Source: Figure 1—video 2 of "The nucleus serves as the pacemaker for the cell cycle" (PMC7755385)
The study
The authors spread cycling Xenopus laevis egg extract in thin layers (3 µl, about 200 µm deep) under mineral oil in 96-well plates, film it through repeated cell cycles, and ask where in the extract mitosis starts, comparing extracts with different added components.

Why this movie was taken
It is a close-up related to Figure 1 and Figure 1—video 1, in which the extract was supplemented with demembranated sperm, which supply chromatin and centrosomes. This is cell-free cytoplasm, not intact cells. Two probes were used: SiR-tubulin (red), which brightens when bound to microtubules (high in interphase, low in mitosis), and NLS-mCherry (green in the paper's figures), which accumulates in nuclei and disperses when the nuclear envelope breaks down. The two frames seen look red only; whether green appears in between is unsure. Single panel, epifluorescence, 5x objective. Frame intervals in the study were 30 s to 2 min; the interval and scale for this movie are not given.

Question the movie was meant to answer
How do the microtubules, and any visible nuclei, in one small region change over successive cell cycles, and where do the changes begin?

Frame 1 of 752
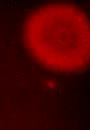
The system is undiluted cytoplasm from *Xenopus* eggs, with no cell boundaries but with its cell-cycle oscillator still running. Cyclin synthesis raises Cdk1 activity until positive feedback switches the cytoplasm into mitosis; APC/C then destroys cyclin and returns it to interphase. In this type of extract, sperm chromatin builds nuclei that concentrate cell-cycle regulators, while sperm centrosomes nucleate microtubule asters. Because active Cdk1 promotes its own activation in neighbouring cytoplasm, mitosis can spread as a wave. SiR-tubulin reports this as a fall in polymer, so the experiment can ask whether the fall begins at nuclei or asters.

At the start, microtubule polymer is distributed very unevenly. One large, roughly round domain is strongly labelled, consistent with interphase-like assembly, while most of the surrounding extract has little signal. The domain's periphery is brighter than its interior, as expected if an aster has grown outward and is densest near its edge. The dimmer middle could instead mean that central microtubules are already disassembling, or that the layer varies in thickness; one frame cannot separate these. A small separate focus nearby is probably a young aster or microtubules around sperm chromatin. No NLS-mCherry-filled nucleus is identifiable, so nuclear state remains unknown.

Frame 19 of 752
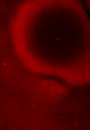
Mitosis has begun near the centre of the large aster and is spreading outward, while the aster's edge is still growing in interphase. A small microtubule-poor spot opens at the centre, then deepens and widens without a pause into a round cleared region that more than doubles in radius between frames 13 and 19. Because the spot grows directly into the clearing, it is more likely the first local loss of polymer than a nucleus excluding tubulin; spreading of active Cdk1, which destabilises microtubules, would explain it. The clearing front outpaces the aster's margin, so the polymer ring narrows. A tiny central focus remains, perhaps a spindle or centrosomal microtubules around sperm chromatin; NLS-mCherry gives no readable nuclear signal to settle this.

The separate focus spreads into a larger patch, supporting the young-aster reading, and SiR-tubulin rises in surrounding extract, so that cytoplasm is still building polymer. A microtubule-poor seam now separates the two asters. In other egg extracts, neighbouring asters form such boundaries where CPC-positive interaction zones block interpenetration (PMC7759381).

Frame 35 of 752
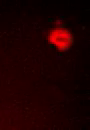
The mitotic wave completes its sweep, and the cytoplasm where it began is now the first to rebuild microtubules, probably because APC/C has destroyed cyclin there and Cdk1 activity has fallen. The large aster's polymer ring fades, followed by the neighbouring aster and lastly the most distant cytoplasm, where a faint remnant persists. Mitotic entry therefore travelled well beyond the aster that started it.

Before that sweep ends, SiR-tubulin brightens at the tiny central focus, perhaps first as a spindle. The signal then expands steadily, more like an interphase aster growing from sperm-derived centrosomes. This supports reading the earlier focus as a microtubule-organising site. A dim slit opens inside it, possibly chromatin or a re-forming nucleus excluding tubulin, or a gap between two sister asters; NLS-mCherry does not settle this.

A second, weaker focus appears beside it, perhaps another nucleation site. The neighbouring aster's site shows no regrowth yet, so it either lags or lacks a strong organiser.

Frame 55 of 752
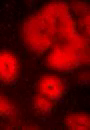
The extract is returning to interphase region by region, roughly in the order it entered mitosis: asters regrow first around the leading site, then at progressively more distant ones. Cdk1 inactivation probably follows the mitotic entry wave outward, releasing each organiser to build polymer. New foci light up beside the leading aster and, probably, at the neighbouring aster's former site, then a companion and the farther cytoplasm follow. Each enlarges steadily, with little polymer between them, so growth is organiser-centred. Not every organiser need be a sperm centrosome: egg extracts also build asters without centrosomes, including in nucleus-free regions of extract containing sperm (PMC12516129).

The leading aster becomes a lobed cluster. Two lobes carry their own dim cores, suggesting several organisers, while the original slit widens into a pocket where lobes meet. Dark seams persist between some asters, again suggesting boundaries that limit overlap.

The middle aster starts solid, then gains a dark centre while still expanding. A re-forming nucleus excluding tubulin could do this, but in this study's extract without sperm many asters have the same dim core, so a core is evidence for neither a nucleus nor mitosis.

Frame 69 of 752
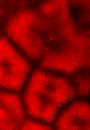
The asters have grown until they meet, dividing the continuous cytoplasm into cell-like polygonal territories. Their rounded margins flatten and advance toward one another until only narrow, microtubule-poor seams remain. These seams then persist, supporting the earlier boundary reading, though no boundary protein is labelled here.

The middle aster and its companion instead come to share one territory, with no continuous seam between them. A second dim pocket opens near their junction and enlarges beside the original core, perhaps a gap between organisers; neither pocket shows a nuclear point.

The leading cluster, first to regrow, is now losing polymer inside: its dim pockets broaden and merge while its free edge still advances into open cytoplasm. Inside them a single compact point appears by about frame 65 and brightens, the first sign of a nucleus, probably importing NLS-mCherry. A nucleus still filling argues for interphase, so this gradual loss, which has no sharp front, is more likely hollowing as microtubules redistribute outward than the next mitosis. The point is far smaller than the pockets, so exclusion by the nucleus cannot account for them.

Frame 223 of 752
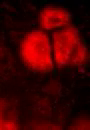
The oscillator passes through two more mitoses, and only the second visibly divides an aster. In the first, the leading aster's compact point brightens through interphase, consistent with NLS-mCherry import, then is gone by about frame 97. Polymer clears around its site a few frames later, and the clearing sweeps into the lower territories by about 145. That site rebuilds a single aster while a ring-shaped one without a clear nuclear point grows above it, so this mitosis did not visibly double the aster.

One point refills the single aster from about 149 and vanishes by 185 as polymer clears around it and near a neighbouring seam, consistent with envelope breakdown at mitotic entry. A short microtubule streak, probably a spindle, replaces it and gives way to two adjacent foci at about 201. These grow into separate sister asters, probably from the spindle poles, with a microtubule-poor seam between them.

Both times, clearing starts around this nucleus and reaches the lower aster only while the leading site is already regrowing, matching that aster's later assembly. Polymer dims gradually before each clearing while the nuclear point is still brightening, so gradual dimming belongs to interphase.

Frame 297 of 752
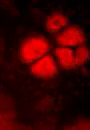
The extract has run another division cycle, and both sister asters now behave like the daughters of a dividing cell. Each holds one compact point that brightens as its aster expands, supporting NLS-mCherry import and suggesting the previous division gave chromatin to both sisters. The points then vanish as polymer clears around them, consistent with envelope breakdown at mitosis, and two foci replace each one. Two asters have thus become four, with new microtubule-poor seams between siblings. Both pairs separate at a steep angle to the previous division, perhaps because centrosomes align with the long axis of each territory, as in early embryos.

Clearing again starts around these nuclei: territories farther away keep their polymer while the new foci are already growing, then lose it. Asters without a visible nuclear point, such as the ring-shaped one above, do not clearly double. They may lack duplicating centrosomes rather than chromatin: in this study's extract given HeLa centrosomes, territories subdivide over successive cycles although very few show a nuclear point. Polymer dims gradually while the nuclear points are still bright, again showing that dimming alone does not mark mitosis.

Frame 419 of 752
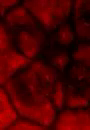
The extract completes another division and has entered the following mitosis, so the nucleus-bearing asters now cleave repeatedly, much like blastomeres. During the intervening mitosis, short microtubule streaks, probably spindles, gave way to paired foci lying along the same axes, making the four asters eight. The new pairs again lay steeply across the previous division, supporting alignment to territory shape. The ring-shaped aster, still without a nuclear point, regrew late and stayed single, as expected if it has no duplicating centrosome; the movie cannot separate that from its lack of chromatin.

Through interphase most daughters gained a bright point with clearer mixed-channel signal, better evidence for nuclei importing NLS-mCherry, while polymer slowly thinned. The points then vanished and polymer collapsed abruptly, as expected when Cdk1 switches on. The large lower territory now clears around its off-centre nuclear site but keeps a crescent on the far side, as it did one cycle earlier. Mitosis therefore repeatedly starts near the nucleus, perhaps because nuclei concentrate cell-cycle regulators, as proposed for egg extract in tubes (PMC7314552). The leftmost aster, whose point stayed faint, still keeps its polymer.

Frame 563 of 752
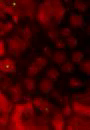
The extract has divided twice more without membranes, and most of the crowded central territories are again in mitosis. In each round the nucleus-bearing sites gave paired foci, at about frames 437 and 509, which quickly grew into sister asters with seams between them. Clear nuclear points rose from about 7 in the field to 14 and then 22, so chromatin was shared between most sisters. Compact points appeared only after these territories formed, then brightened to roughly one per territory; their clear mixed-channel signal makes NLS-mCherry import a strong reading.

In the present mitosis, polymer collapses first in the crowded centre, around nuclei that are still bright; the points follow about four frames later. Microtubule collapse may need less active Cdk1 than envelope breakdown, or the envelope may take longer to leak. A leftmost aster keeps both its point and its polymer, so entry is locally staggered. The large lower territory again clears inside while its margin persists.

The ring-shaped aster again gained no nuclear point, stayed single and now retains more polymer than its nucleated neighbours. This links nuclei to early mitotic entry; its failure to double could reflect missing centrosomes as well as missing chromatin.

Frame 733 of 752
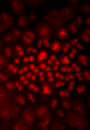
The extract now cycles as a centre-to-edge wave across many small, nucleus-bearing territories, and the central ones have just divided again. Two full cycles have passed: paired foci filled the centre near frames 581 and 665, and clear nuclear points rose from about 22 to 41 and then 66. In the latest cycle, central asters formed while the outskirts were still mitotic, then each slowly gained a nuclear NLS-mCherry point. Polymer cleared from the centre outward, and at 733 closely paired foci, probably sister asters, fill the centre while outer sites show only short streaks, perhaps spindles.

Central nuclei again hold NLS-mCherry after their surrounding polymer has largely gone, then lose it about six frames later, so this order is now repeatable across many nuclei.

A few sites carry large, lobed nuclear clusters and return as single, brighter asters. One cycle earlier several of these places held two points inside one territory, so the extra chromatin probably comes from sister nuclei that were never partitioned, or from failed segregation. A large upper aster without a nuclear point clears late, again linking nuclei to early entry, although its distance from the centre could contribute.

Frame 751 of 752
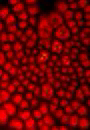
Mitotic exit now sweeps outward and returns almost the whole field to interphase, completing the division wave. Just outside the centre, short streaks give way to paired foci, which separate into sister asters; the same sequence follows at the outskirts, supporting the spindle reading. Growth is quick until neighbours meet, then seams hold the territories apart. Outer asters become larger and brighter, probably because fewer organisers share that cytoplasm, while central polymer stopped rising by about frame 741, consistent with its earlier start.

The unusually large sites again regrow as single, broad asters. NLS-mCherry returns visibly there first, most clearly as a cluster of points in the one above the centre, while most small asters lack distinct points. Several nuclei left in one territory, or chromatin that failed to segregate, would give this: larger or multiple nuclei make import easier to detect. The upper ring-shaped aster also reforms late and single, and a small gap above it remains unfilled, perhaps lacking an organiser.

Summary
Egg cytoplasm without cell membranes runs its own Cdk1 oscillator. Cyclin build-up probably triggers microtubule loss and nuclear envelope breakdown, and cyclin destruction allows both structures to re-form. The field passes through ten mitoses. The first interval is about 94 frames and later ones 70–78. The clock in Figure 1—video 1, which shows this same region rotated, gives about 0.4 min per frame, so roughly 38 min and then 28–31 min.

In the first mitosis (by frame 19), polymer cleared outward from the middle of one large aster. Asters regrew from organisers by frame 55 and met at persistent seams by frame 69, when a first nuclear point was visible. The next mitosis (about 97–145) started around that nucleus but returned a single aster. From about frame 185 the nucleus-bearing aster divided: its point vanished, a probable spindle formed, and two sister asters grew. Four asters (297), eight (by 419) and many smaller territories followed. Clear nuclear points per cycle rose 1, 1, 2, 4, 7, 14, 22, 41, 66.

Within each interphase at the leading sites, polymer peaked early and thinned, while nuclear points brightened late. Gradual thinning, then abrupt collapse, is the normal sequence, so dimming alone does not mark mitosis.

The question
The movie answers this partly. From the third mitosis onward, microtubules collapse, short streaks give paired foci at nucleated sites, and sister asters grow until they meet. NLS-mCherry points gather late in interphase and vanish at mitosis. Their order relative to polymer shifts: the lone early nucleus lost its signal no later than the polymer around it, whereas in the last three mitoses polymer went first, by about 4–6 frames (2 min).

Changes usually begin around nucleus-bearing sites and spread outward (from the second mitosis on). Territories without a nuclear point generally clear and regrow later. In the first mitosis, clearing began inside an aster, but no nucleus could be identified. The spread of entry times across the field fell from about 40 frames in the second mitosis to 12–17 in the last three, as nuclei filled the cytoplasm.

Nuclei and centrosomes usually occur together here, and late territories are often farther from the centre, so the movie links nuclei to early entry without proving that they cause it. Extract without sperm in this study still shows sweeping clearing fronts, so waves do not require nuclei. In other extracts, DNA without centrosomes is enough to set a pacemaker (PMC7314552). Cdk1 activity was not imaged.

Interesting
1. *Sister asters separate steeply across the previous division axis (297, 419).* As in early embryos, centrosomes may align with the long axis of their territory, here without a membrane. I am moderately sure, from few divisions. Test: track axes against territory shape, confine extract in shaped wells, and inhibit dynein.

2. *Asters without a visible nuclear point do not clearly double, and some crowded sites keep too much chromatin.* Extract given HeLa centrosomes subdivides with very few nuclear points, and extract without sperm does not, so doubling probably follows centrosomes rather than chromatin. Some central territories held two points (about 622), then large lobed nuclei (708), and regrew as single asters (733, 751), suggesting nuclei that were not partitioned. I am moderately sure. Test: image labelled histone and centrosomes at higher magnification.

3. *The cycle does not obviously lengthen while clear nuclear points rise from 1 to about 66.* After a long first interval, it stays near 72 frames. The oscillator may be insensitive to this increase; in embryos, a high nuclear-to-cytoplasmic ratio eventually slows the cycle. I am fairly sure of the timing across this field. Test: measure local periods at different sperm densities, and inhibit Chk1 if slowing appears.

